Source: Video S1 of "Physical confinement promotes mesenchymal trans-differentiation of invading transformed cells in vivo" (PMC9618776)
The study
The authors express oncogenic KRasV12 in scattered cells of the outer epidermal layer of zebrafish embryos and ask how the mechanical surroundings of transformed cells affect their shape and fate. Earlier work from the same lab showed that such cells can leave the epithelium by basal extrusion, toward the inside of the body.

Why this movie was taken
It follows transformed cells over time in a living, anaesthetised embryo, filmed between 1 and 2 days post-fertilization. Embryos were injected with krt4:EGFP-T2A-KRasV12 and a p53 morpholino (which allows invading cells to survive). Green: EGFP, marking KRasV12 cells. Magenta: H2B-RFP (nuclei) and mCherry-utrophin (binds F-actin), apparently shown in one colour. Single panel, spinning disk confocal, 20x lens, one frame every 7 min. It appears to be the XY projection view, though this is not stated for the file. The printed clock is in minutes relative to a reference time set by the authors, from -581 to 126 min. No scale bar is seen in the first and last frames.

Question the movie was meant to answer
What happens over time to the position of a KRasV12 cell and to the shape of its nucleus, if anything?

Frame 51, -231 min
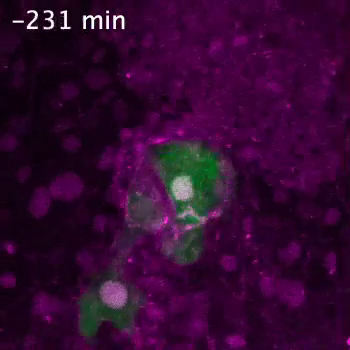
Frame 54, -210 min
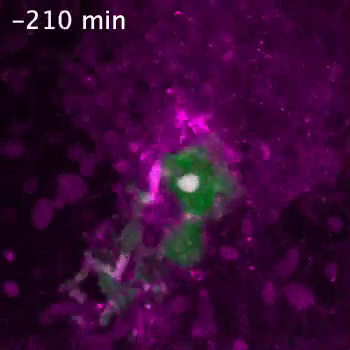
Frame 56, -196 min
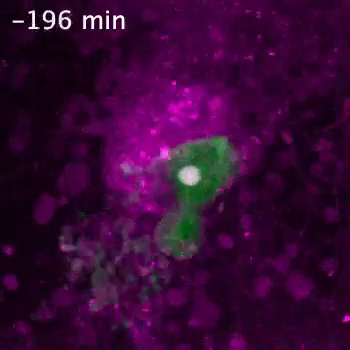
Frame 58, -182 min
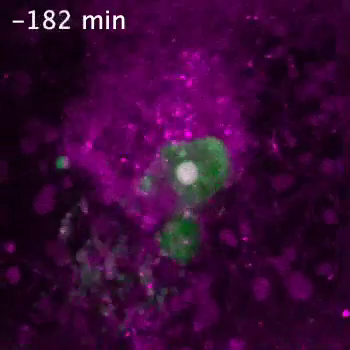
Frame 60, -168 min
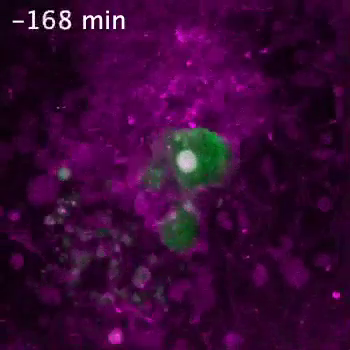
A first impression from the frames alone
Weak-cell breakup, local utrophin flare, strong-cell shrinkage and neck reopening occur within about 20 to 30 min. Seen: between about -217 and -196 min the weak cell's nucleus becomes a bar and the cell breaks up. Utrophin-rich bars and patches flare around the strong cell, whose body and nucleus reach a small projected area. The internal utrophin arch at its neck disappears and EGFP becomes continuous from body to lobe. The notes treat these as separate events. Inference: one event may link them, either a contraction pulse in the overlying epidermis that squeezes both transformed cells, or a signal from the dying cell that makes its neighbours contract. Established: dying epithelial cells can signal neighbours to assemble contractile actomyosin. The order matters: a flare before the bar would suggest crushing, a flare after it a response to death. Caveat: a specimen or focus shift could produce some of this, and the strong nucleus had been shrinking since about -315 min.

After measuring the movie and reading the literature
Cell death coincides with a neighbouring tissue flare
In one zebrafish embryo, as one cancer-gene-carrying skin cell broke apart, the tissue around a second one brightened for about 40 minutes and that cell's nucleus briefly looked smaller, but the tissue had begun to change earlier and did not measurably pull inward, so cause is unknown.

The tests that would settle this, depth, separated channels, myosin and ablation, cannot be run on this file, and the contraction test that could be run came out against the first reader's idea. What remains is one coincidence, in one pair of cells, in one movie.

Two KRasV12 cells lie side by side in embryonic skin. The dimmer one has a round nucleus until -224 min, a dense bar at -217, and is in fragments by -203. Around the brighter cell, strongly labelled low-green pixels rise from a median of 341 to 664, 1418 and then 3449 at -196, before falling to 496 at -168. Its nucleus loses about a quarter to a third of its projected area in 21 min and partly recovers. Total EGFP stays steady while the side lobe gains EGFP, by half in a fixed disc. The neck briefly widens and then closes further. So "shrinkage" is better described as reshaping, and EGFP was never interrupted at the neck.

Several results weaken a causal link. The flare is mostly broad brightening; fine structure barely exceeds baseline (680 against 534, and 608 elsewhere). A smaller rise follows without a death. Similar nuclear falls recur at 58-61 and 74-77. The bright cell's own collapse brings no flare, so 1 of 2 collapses is accompanied. A fixed mask shows little loss from the body. Flow around the cell is not inward, and is outward at -203 and -196, although an imposed 3 px contraction was detected. In favour, flare and nuclear changes correlate at -0.29, matched by 2.4% of shifted series, largely from this episode.

Order also matters. A diffuse magenta haze entered 80 min before the death and its area doubled at -231; the nucleus began shrinking at -224, before the bar. I therefore favour, at about 40%, a tissue movement or tilt already under way that affected both cells; response to death gets about 25%, coincidence 20%, pure optical artefact 15%. F-actin is inferred, because H2B and utrophin share one colour.

Figure 1, the only figure of this experiment, jumps from -581 to -56 min and plots circularity only; the text and mmc1.pdf do not mention the second cell. The nearest opened paper, PMC10328535, already shows neighbour actin accumulating beside dying zebrafish skin cells, and PMC8664939 shows extruded KRasV12 cells fragmenting. New here is only the simultaneous reshaping of a second transformed cell, seen once and unexplained.

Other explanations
1) Neighbours respond to the dying cell with actin accumulation and contraction, squeezing the strong cell: about 25%. For: clear rise in the bar's frame, peak 21 min later, published kind of response. Against: no inward flow, weak fine-scale signal, haze and nuclear change come first, no flare at the strong cell's own collapse.
2) Independent events that coincide, with the strong cell's nucleus rounding or tilting by itself: about 20%. For: nucleus had been shrinking since about -385 min and similar falls recur (58-61, 74-77); smaller and brighter fits rounding. Against: timing correlation beats all but 2.4% of shifts.
3) Pure focus, projection, drift or codec artefact: about 15%. For: field moves about 8 px and back at 46-48, apparent keyframes at 1, 31, 61, 91, abrupt regional on/off of haze, no z. Against: 52-57 contains no apparent keyframe, control fields register with correlation 0.71-0.95 and shifts under 5 px, lower-right corner steady, large 46-48 jump gives no flare.
4) Debris or phagocytes make the flare: minor; the main upper patch lacks green and debris lies below left.

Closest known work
Nearest: PMC10328535 (opened). Zebrafish skin with utrophin probe: neighbours accumulate actin at the membrane touching a dying periderm cell for both death types; calcium wave with ASC death. Same tissue and kind of response. Differs: no oncogene, no nearby transformed cell deformed, and no periderm actin change above a dying basal cell. Left as new: only the coincident deformation of a second KRasV12 cell, n=1, cause untested.
PMC8664939 (opened): same lab; KRasV12 cells extrude basally, an actin ring pinches off the apical membrane, many invaded cells fragment and die. Neck and death are of known kinds; no linked effect on another KRasV12 cell in passages read.
PMC5665469 (opened): actomyosin ring contracts around laser-damaged zebrafish EVL cell; younger embryo, minutes.
PMC6224566 (opened): vSrc cells split by their own ring; resembles the neck only.
PMC4337653, PMC7810754 (not opened; abstracts): S1P signal to neighbours; neighbour actin at apoptotic extrusion.

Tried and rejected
Inward contraction by optical flow: not found; the positive control responded, though only about half the imposed size, and motion in depth is invisible. Haze as a simple condensing sheet: area 30,556 (frame 54) to 22,401 (55) while integrated signal fell 1517 to 1315, then rose to 1660 by 58; not conserved. Strong-cell loss of material: rejected, total EGFP steady. EGFP gap at the neck: rejected. Nuclear fall as unique: rejected at fixed thresholds. Flare as mainly fine actin structure: not supported after high-pass. Nuclei persisting under haze by template correlation: uninformative, control corners also decorrelate. First body threshold merged body and lobe, replaced.

